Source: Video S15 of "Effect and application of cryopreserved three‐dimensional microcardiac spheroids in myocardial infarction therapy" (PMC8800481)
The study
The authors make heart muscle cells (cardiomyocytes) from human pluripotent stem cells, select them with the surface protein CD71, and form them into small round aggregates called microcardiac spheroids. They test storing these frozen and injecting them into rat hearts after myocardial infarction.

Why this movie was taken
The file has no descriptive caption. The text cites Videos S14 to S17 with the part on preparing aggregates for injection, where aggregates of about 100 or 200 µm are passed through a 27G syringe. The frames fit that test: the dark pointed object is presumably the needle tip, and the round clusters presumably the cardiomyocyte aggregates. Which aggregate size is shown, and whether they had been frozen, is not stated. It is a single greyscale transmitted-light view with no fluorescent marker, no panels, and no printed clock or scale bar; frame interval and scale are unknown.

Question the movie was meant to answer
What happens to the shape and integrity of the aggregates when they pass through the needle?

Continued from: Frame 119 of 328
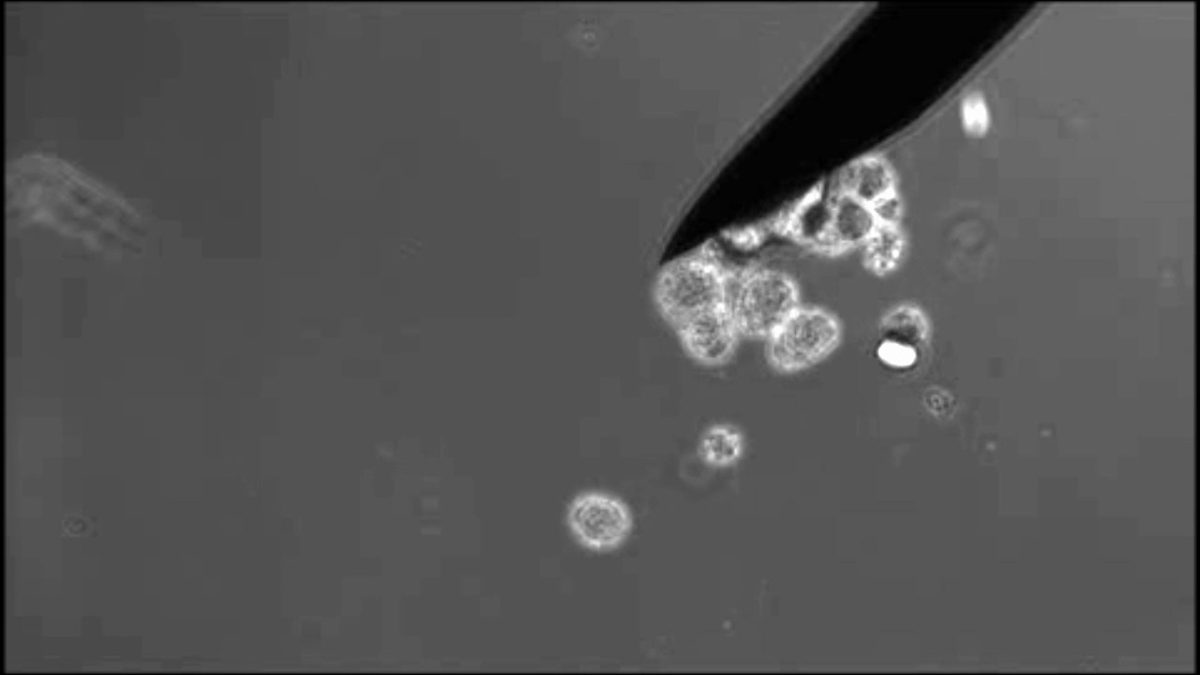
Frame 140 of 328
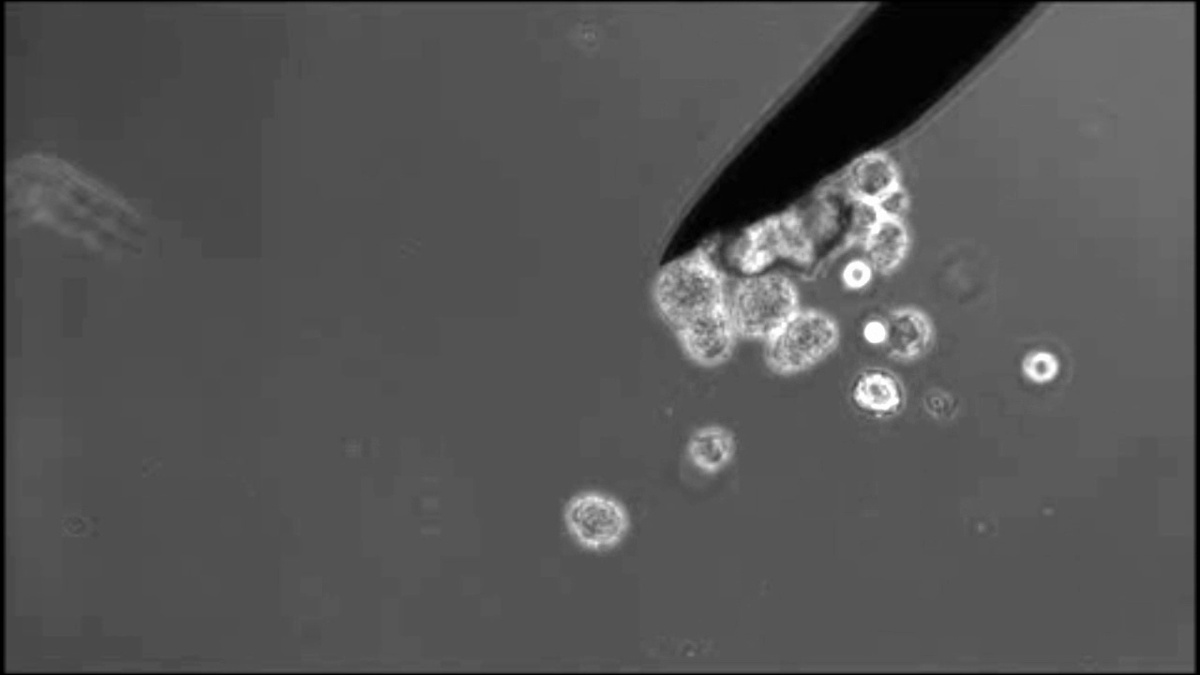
Delivery continues, and the newest aggregates come out compact and pull away from older ones cleanly. The body that looked elongated beside the shaft becomes a round ring as it slows, supporting motion blur. The earlier newcomer moves clear of the grainy aggregate, rounds up and takes on internal texture; light bending through overlapping tissue explains its flattened look better than compression, and the grain again fits settling through focus.

Two smaller bright bodies then emerge one after the other at the shaft-side group. The first crosses its lowest lobe and drifts on alongside the grainy aggregate without stopping; the lobe stays whole, so passing over it in depth is likelier than shedding. By the needle scale their bright cores are about 80 to 100 µm wide, far too large for typical single cardiomyocytes.

Within that group, an irregular, dark-edged mass covers the lobes nearest the needle, probably another aggregate or clump arriving above them. A torn or squeezed tissue is possible, but no cells visibly scatter. The bevel group hardly changes.

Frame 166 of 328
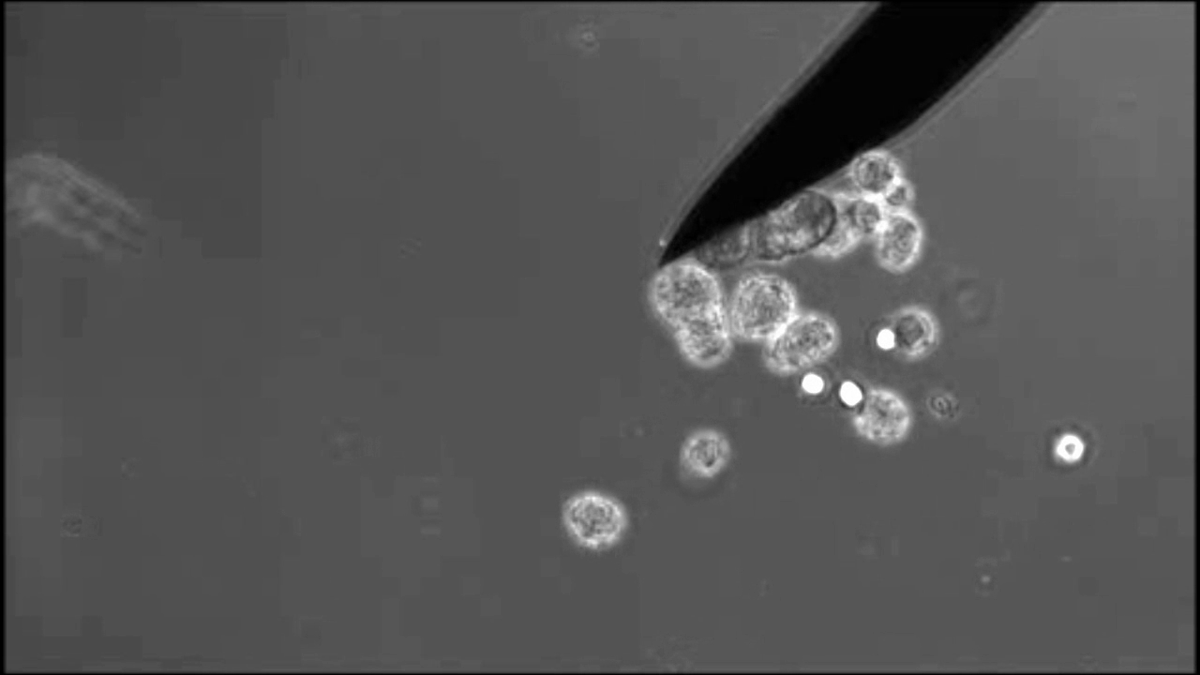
The irregular mass by the shaft smooths into a long, capsule-like body with one continuous rim, then partly disappears behind the needle, so its torn look was not lasting damage. It is roughly 200 µm wide and 500 µm long by the needle scale, near the nominal bore in width, so it could be tissue or a packed row of aggregates moulded during passage. Rounded compartments and a waist now show inside, favouring several aggregates in a row, though overlap and focus could also produce this.

Another small bright body appears from beside the shaft-side group, crosses its lowest lobe and overlaps the edge of the grainy aggregate. The earlier one has already moved on from that very spot, so such contacts are loose, and brief overlap or touch is not fusion. The bright aggregate below broadens into cellular grain, again fitting settling. Isolated aggregates stay compact, and no cells visibly scatter.

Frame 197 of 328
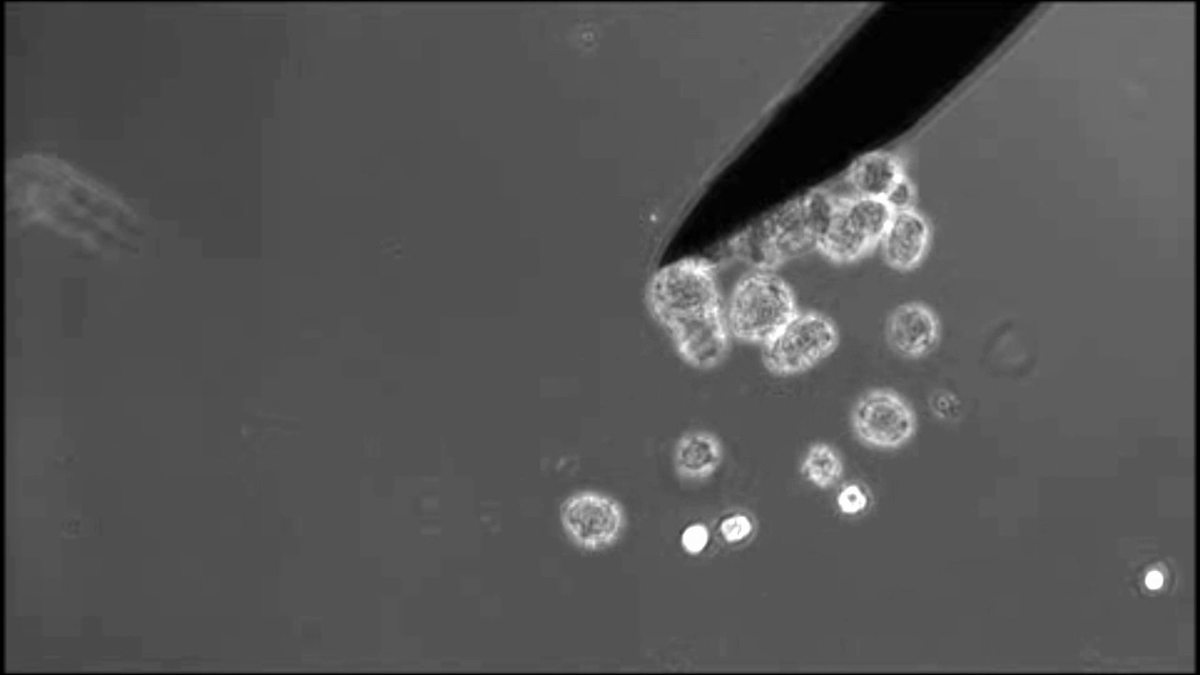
Delivery continues, and the small bright aggregates leave the needle as cohesive tissues that pass older ones without sticking. One slips across the lower free aggregate and comes out round; another crosses the outermost bevel lobe, briefly warping its internal pattern, then catches up with an earlier aggregate farther out. The lobe soon regains its former texture, so light bending through overlapping tissue explains the warp better than a dent or fusion.

One bright body dims and broadens into a grainy aggregate nearly twice as wide as its bright core. This supports settling through focus, and shows again that bright cores understate tissue size. Its bumpy edge may be individual surface cardiomyocytes; slight loosening is possible, but none visibly come away.

The capsule beside the shaft loses its continuous dark rim and becomes granular lobes, favouring packed aggregates and weakening my suggestion of a single tissue moulded by the bore. The bevel group otherwise stays put, and no single-cell cloud appears.

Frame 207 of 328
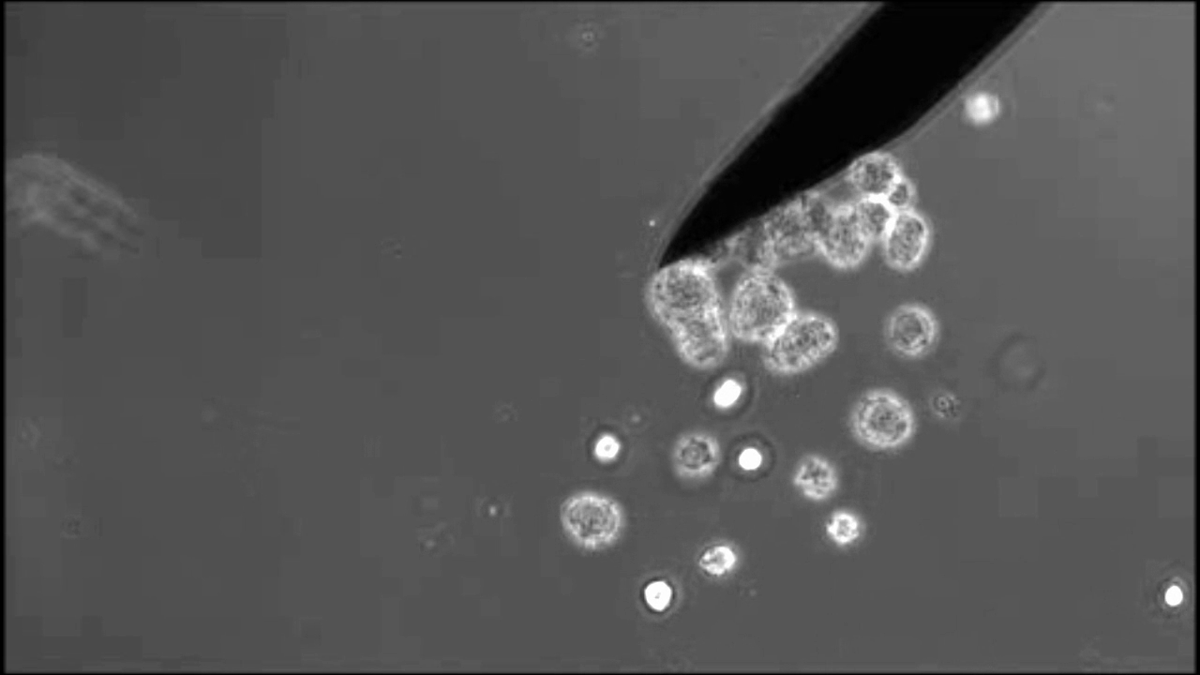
The needle delivers another quick pulse, and three more small aggregates leave it as separate, compact tissues. They streak across the bevel and shaft-side lobes, then slow sharply in open medium: two look round, while the third stays oval at low speed, so it may be an elongated aggregate or two joined. A further body appears beside the shaft at the end.

The older lobes survive these crossings unchanged. The narrow lobe of the two-lobed tissue at the needle tip and one shaft-side lobe look internally distorted while newcomers pass over them but regain their granular texture once they clear, again fitting light bent by overlapping tissue. The large aggregates hardly move, probably because they have settled where flow is weak or are held by contact.

Farther out, two neighbouring aggregates drift apart with no visible bridge, so they had not fused. One of these, and another nearby, change from bright cores to coarse grain, consistent with settling; slight surface loosening remains possible, but no cell cloud appears.

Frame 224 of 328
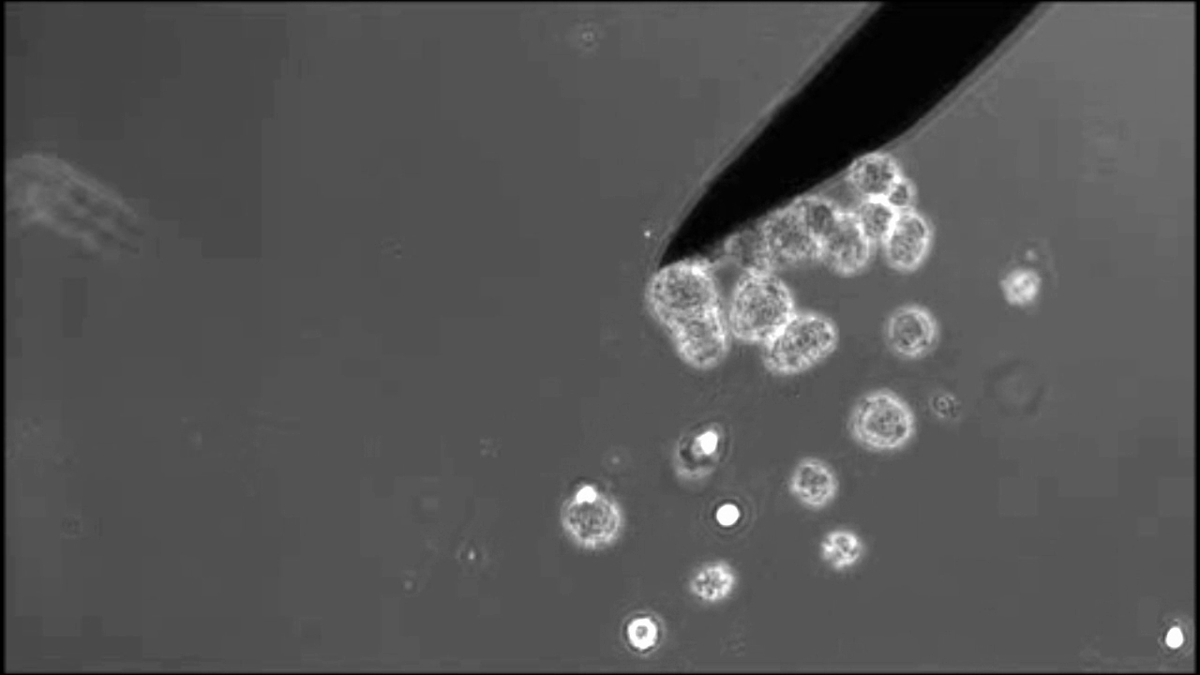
The pulse subsides, and the aggregates drift as if layered in depth: those still bright and compact travel farthest in the open medium, partly grainy ones less, and the fully textured ones hardly at all. That ordering fits settling into slower fluid near the floor. The last body from beside the shaft is an exception, fast yet already broad and grainy, so focus alone does not give its height; a faint speck trails it, perhaps a lost cell or debris.

The oval newcomer remains elongated at low speed, so its shape is probably real: a lengthened aggregate, two joined, or tissue not yet recovered. It slides over a small grainy aggregate, whose outline looks dark and warped beneath it, while another newcomer overlaps the rim of a larger one. Earlier crossings left no lasting change, so bent light is likelier than damage or fusion; separation would test this.

Lobes beside the needle gain clearer borders, again favouring packed aggregates. No visible cell cloud appears.

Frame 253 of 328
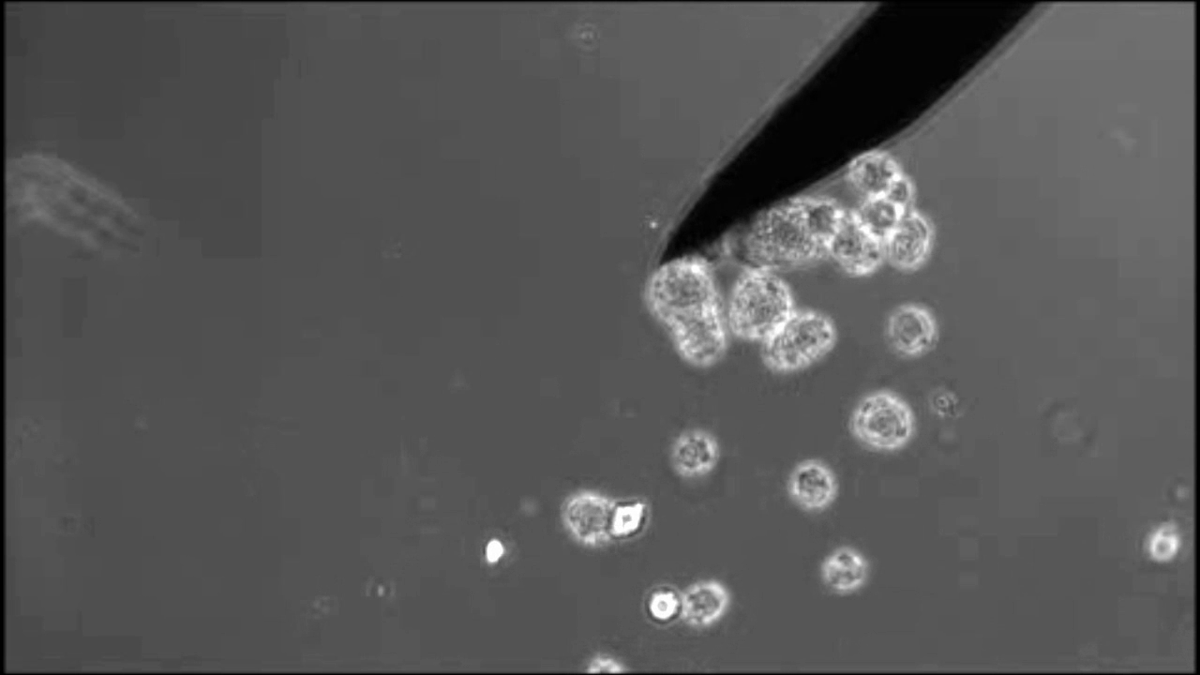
The aggregates pass the separation test: both tissues crossed by newcomers come through intact. The small one that looked dark and warped is round and evenly grainy once the oval newcomer slides off it, and the larger one keeps its full outline as its visitor moves away. Bent light, not damage or fusion, explains those views.

The oval stays non-round in open medium, becoming diamond-shaped, then shorter and broader as it reaches the larger aggregate's rim. Slow recovery of squeezed tissue is possible, but rotation or focus could do the same, and its sharp corners are probably focused light. The round newcomer meanwhile drifts up against another grainy aggregate; neither new contact yet shows adhesion.

The fast body from beside the shaft sweeps on with its speck still nearby, looking smaller and more compact rather than grainier, so settling does not explain every change in texture. Lobes nearest the needle blend into one granular mass, probably by overlapping, since true fusion would be unusually fast. No cell cloud appears.

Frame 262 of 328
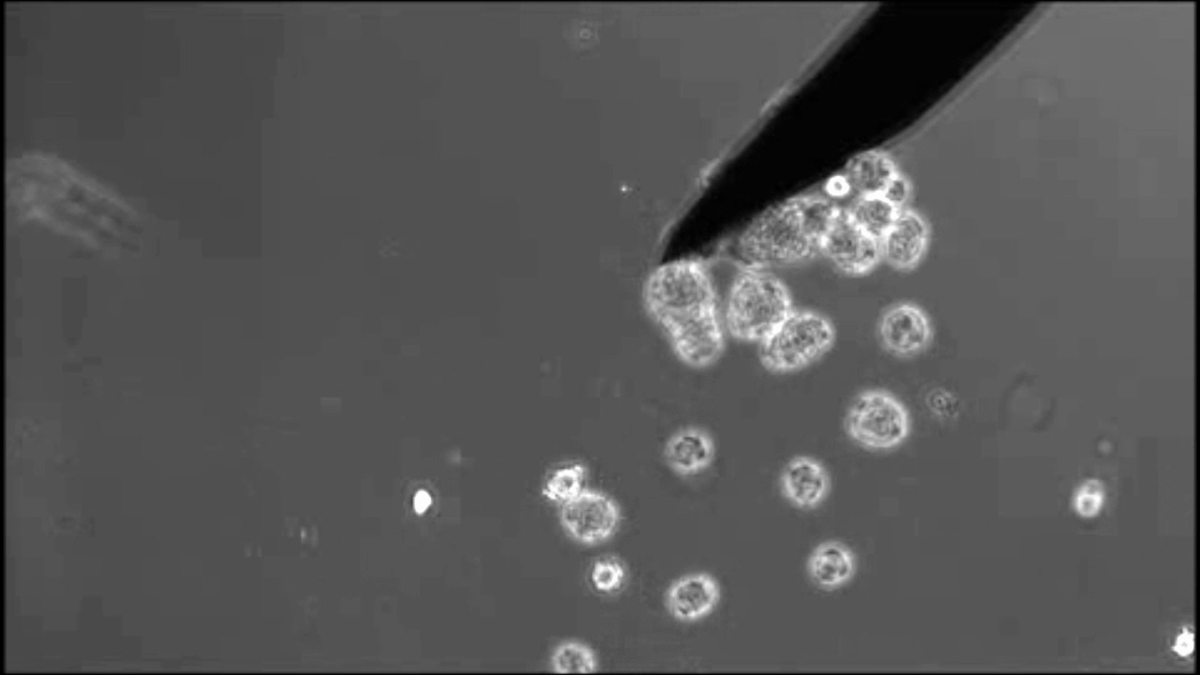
Both newcomers clear the older aggregates they touched, so those contacts were not fusion or firm adhesion. The round one drifts off its grainy neighbour without a visible bridge. The diamond-shaped one crosses the larger aggregate's rim and emerges on the far side, leaving that tissue whole.

The diamond then loses its sharp corners and becomes a compact, knobbly body with a bright ring inside, supporting focused light as the source of those corners. A resting aggregate near the shaft changes from ring-like to speckled at the same time, so a slight focus shift probably contributes. The ragged rim, shared by the round newcomer as it dims, is then probably surface cardiomyocytes coming into focus; slight loosening is possible, but no cells visibly scatter.

The mobile aggregates all drift the same way, including a bright one entering from outside the view, while the grainy ones barely move. A shared current above a slower layer explains this better than needle outflow alone. A small bright ring crosses the shaft-side lobes toward the needle with this current, so it is being carried rather than newly ejected, and the lobes stay whole. Faint material along the needle's opposite side could be debris, matrix or a few lost cells.

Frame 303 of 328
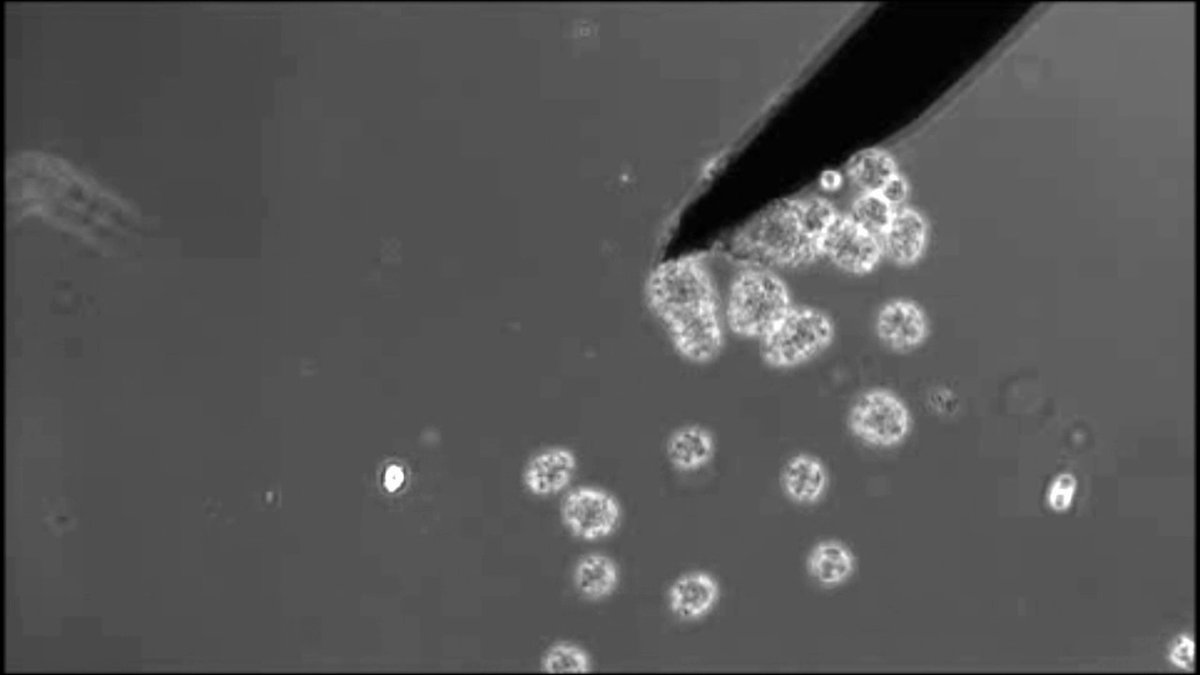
The aggregates come through another stretch of handling intact, carried by liquid that now rocks back and forth. The mobile ones drift away, return almost to where they began, then set off again together, while the bevel group and fully textured aggregates hardly move. The small ring beside the shaft slips behind the needle and reappears in step with this motion, so it too is carried by the liquid, and nothing new is seen leaving the needle.

The former diamond separates from the larger aggregate, swings back close beside it, then eases away again without a visible bridge, so the tissues still do not stick firmly. It and the round newcomer lose their bright rings and become evenly grainy with smoother edges, which weakens my suggestion of loosened surface cells. They swing only about a third as far as the brightest bodies, and the fully textured aggregates a few hundredths as far, fitting slower fluid near the floor; some refocusing may add to the change in texture. The former diamond stays slightly oval, so part of its elongation is probably real. No cells visibly scatter.

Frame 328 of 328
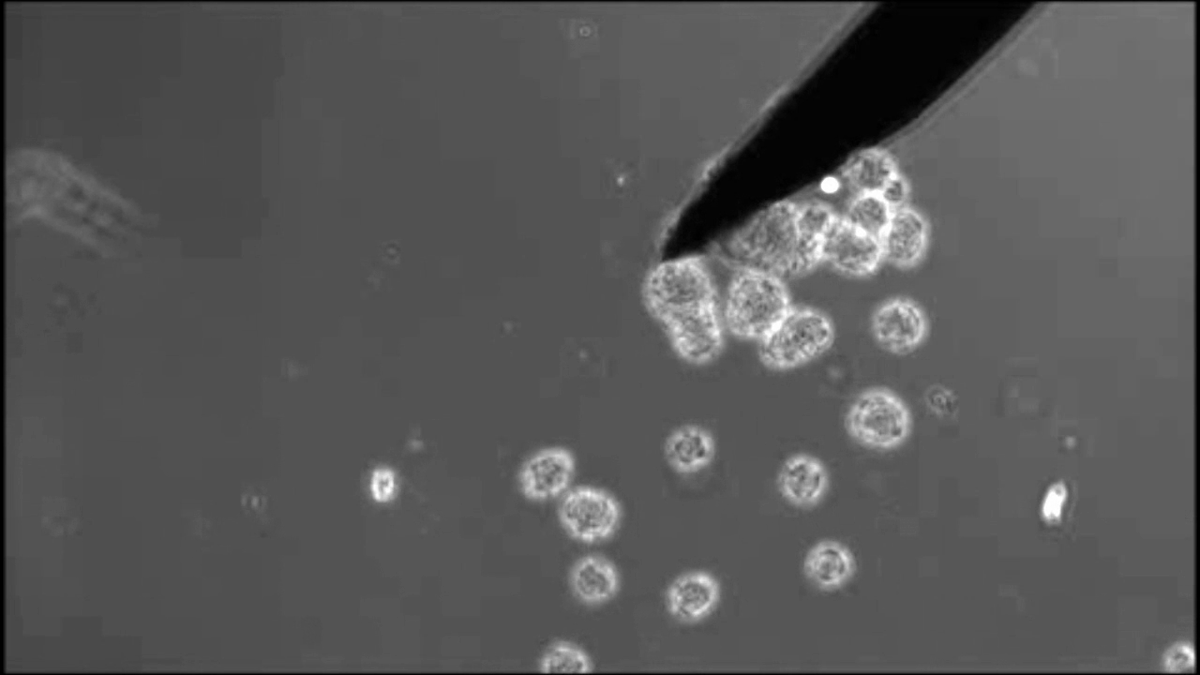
The delivered aggregates end at rest as separate, cohesive tissues. The grainy ones hardly move, the remaining bright bodies creep together on weak flow, and no cells visibly scatter.

Early in the interval, nearly all the aggregates gain smoother rims and finer internal grain together, including those already settled. A fixed mark in the field sharpens at the same moment, so this is a shift in microscope focus rather than a response by the tissues. Earlier aggregates became grainy one at a time, which still fits settling.

With outlines visible, the free aggregates measure roughly 130 to 180 µm at the crest of their bright rim, or 170 to 230 µm at its outer edge, by the assumed needle scale. The rim is partly halo, so the size does not clearly separate the 100 and 200 µm preparations, but each would take up at least about 60% of a nominal 27G bore. Their mostly round shape suggests that junctions and matrix withstood this confinement. The bevel lobes remain packed with visible borders, not evidently fused. The two-lobed tissue at the needle tip, traceable to the early dumbbell, keeps its waist: firmly attached, but not rounding into one. A few small bright bodies remain unidentified, and viability, beating and subtle membrane damage remain untested here.

